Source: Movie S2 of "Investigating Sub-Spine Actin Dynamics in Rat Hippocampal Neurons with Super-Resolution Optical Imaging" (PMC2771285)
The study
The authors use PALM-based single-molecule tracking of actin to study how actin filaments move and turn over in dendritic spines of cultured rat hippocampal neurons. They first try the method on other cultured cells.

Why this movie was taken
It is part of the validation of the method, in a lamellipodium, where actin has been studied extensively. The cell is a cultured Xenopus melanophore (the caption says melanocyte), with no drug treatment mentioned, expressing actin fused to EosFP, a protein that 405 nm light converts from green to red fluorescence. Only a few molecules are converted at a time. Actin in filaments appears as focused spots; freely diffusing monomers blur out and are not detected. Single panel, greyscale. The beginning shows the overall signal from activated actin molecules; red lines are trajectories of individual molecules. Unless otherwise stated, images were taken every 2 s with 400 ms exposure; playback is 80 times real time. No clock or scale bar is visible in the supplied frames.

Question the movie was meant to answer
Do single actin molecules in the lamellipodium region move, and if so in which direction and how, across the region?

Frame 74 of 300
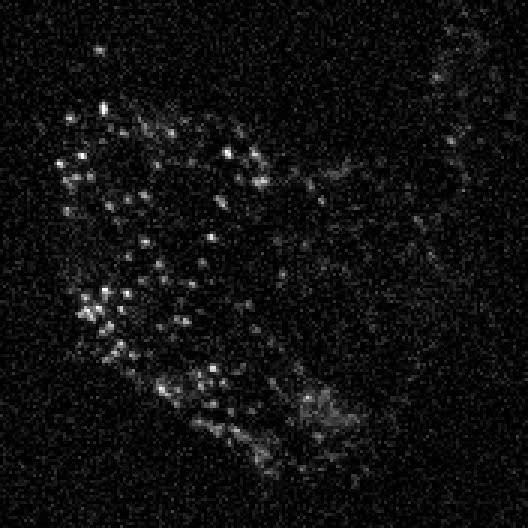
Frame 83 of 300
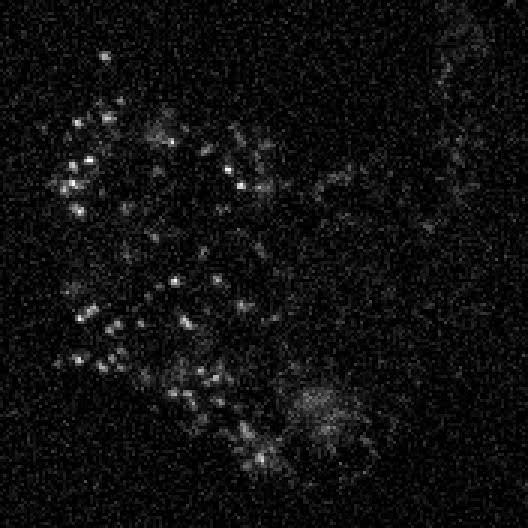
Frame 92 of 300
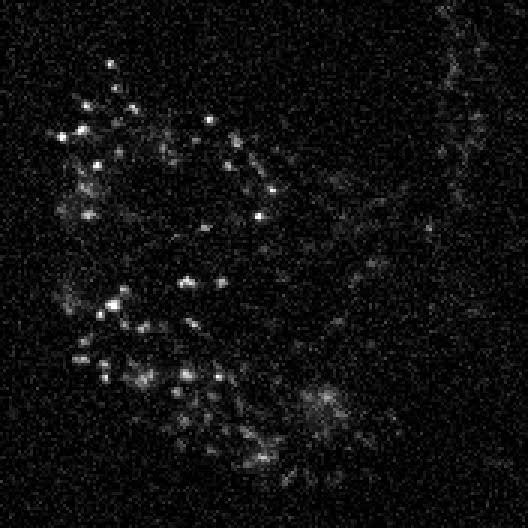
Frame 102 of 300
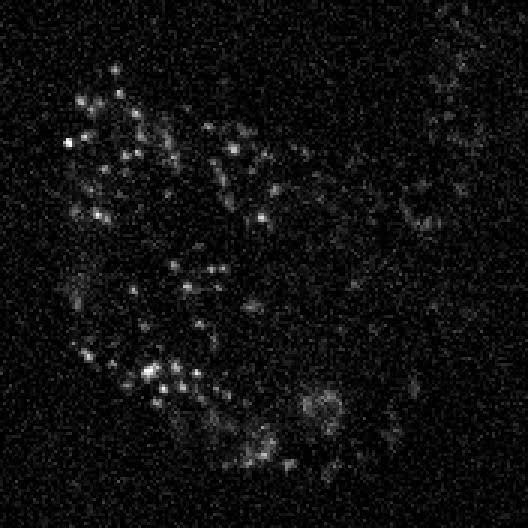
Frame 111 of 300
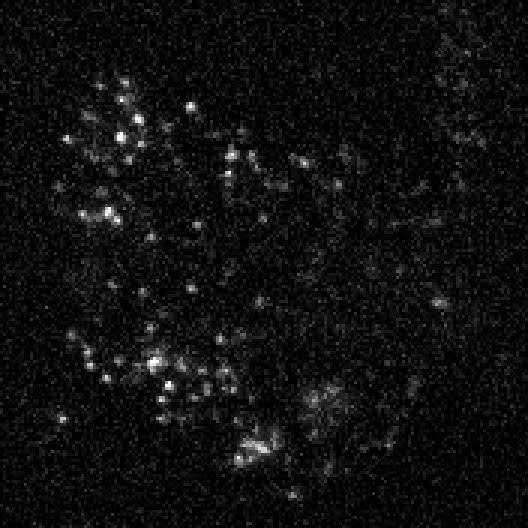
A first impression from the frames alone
Diffuse actin dome condenses, opens into a ring, then disperses. Seen: a broad hazy patch becomes more compact by about frames 92-94, looks like a hollow ring at 102-103, is broken by 111-112 and is largely dispersed by 119-129. Sharp subunits nearby keep flowing, so whole-field defocus is unlikely. Inference: the sequence resembles a circular dorsal ruffle or macropinocytic cup, or actin around a vesicle or podosome-like structure. It is not part of the lamellipodial flow the movie was made to show. A fold passing through focus could also give a ring.

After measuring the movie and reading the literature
Fading actin patch briefly looks like a ring
In one pigment cell, a blurry stationary patch of actin shrank and faded over a few minutes and looked hollow for about 24 seconds, but similar hollow shapes turn up by chance all over this sparsely labelled movie, so only the fading is secure.

What was missing from the first version was a chance control for the hollow, and it came out against it. A ring of this size, closed in a 12-frame mean and present in all four 3-frame blocks, occurs 132 times in the movie and 34 times at comparable brightness. Sparse, slowly changing spots make rings often. Only an added demand for an even rim and dark surroundings, chosen after seeing the patch, reduces the 34 to 2: this patch and one in the neighbouring cluster.

What stands, in one patch of one cell, is this. A hazy actin patch on the lower flank is already present when the data begin at frame 51. It becomes smaller and rounder by about frame 104, unevenly and with some exaggeration from a fixed threshold, while its centre stays put. Its middle dims faster than its rim; at frames 99-110 the centre is about half the ring. The dip builds gradually from about frame 70 and its radius does not grow, so "opens into a ring" is too strong. Whether every part of the rim exceeds the centre depends on where the centre is put (a check against). The patch then breaks up and by frames 131-140 has lost about three quarters of its signal, while the rest of the cell hardly changes. That loss is local and is not bleaching of the whole field.

The identity is untested. A small dorsal ruffle or macropinocytic cup is the likeliest, at about 45%: the patch is hazy, stays still beside flowing tracks and has a size (inferred, no scale given) and lifetime like published macropinocytic structures. Cups that fade without closing are known in Dictyostelium. The evidence for a raised position is weak, because crowded spots also lower the focus measure. A fold changing height, actin round a vesicle and a pigment body remain possible; podosomes are less likely. No membrane dye, uptake marker or z-stack exists for this movie.

The paper does not discuss the structure, draws no track in it, and no figure shows this cell. Movie S1 is a thin strip of leading edge and cannot test recurrence.

Conclusion: a real, fading actin patch, with a hollow stage that is visible but no better than suggestive. It is at most one unmarked example of something well known, and of low interest.

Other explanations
1. For the ring: chance arrangement of about 5 visible, persistent spots in a fading patch (about 50% for the ring appearance). For: checks as above; random placement in the same disk gave 0.2-6%, before post hoc choice of place and time. Against: the hazy rim between lumps looks continuous by eye at f105-106 and the even, isolated form is 2 of 34 (post hoc).
For the patch itself:
2. Fold or dome moving through focus (about 20%). For: widefield, hazy. Against: the rim radius is stable and its outer edge sharpens. Whole-field defocus is out (lamellipodium 0.83-0.84 throughout).
3. Actin round a vesicle, or a pigment body (about 15%). For: hollow basal actin shells exist; pigment cell. Against: the patch starts without a hole; no channel to test.
4. Podosome or rosette (about 5%). Against: no sharp cores.
5. Other actin patch not identifiable here (about 15%).
Bleaching alone for the loss: <5%, since the rest of the cell stays near constant.

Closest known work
Nearest, opened: PMC8236918, macropinocytic cups of 0.4-2.9 um with actin lifetimes of about 92-212 s in cultured mammalian cells; same scale and duration, but with markers and uptake assays. What is left as new is only one unmarked, possible example in a Xenopus melanophore. Also opened: PMC7614961, Dictyostelium cups lasting 30-130 s, some fading without closing; PMC4289068, circular dorsal ruffles, larger and propagating; PMC8355319, ruffles to macropinosomes in macrophages; PMC5483015, hollow actin shells round endosomal compartments, mostly longer-lived. Seen only as abstract: PMC5765046 podosome rosettes. No melanophore example came up in one search.

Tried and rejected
Duplicate frames or saturation after frame 50: none. Centroid-based profiles showed no central dip because the box centroid lay 15-20 px too low. Ring search, fixed centre, random-spot simulation, then whole-movie chance controls, which went against the ring being special. Lag correlation for local flow had weak peaks (about 3-4 SD) and is not relied on. Whole-field defocus and global bleaching rejected.

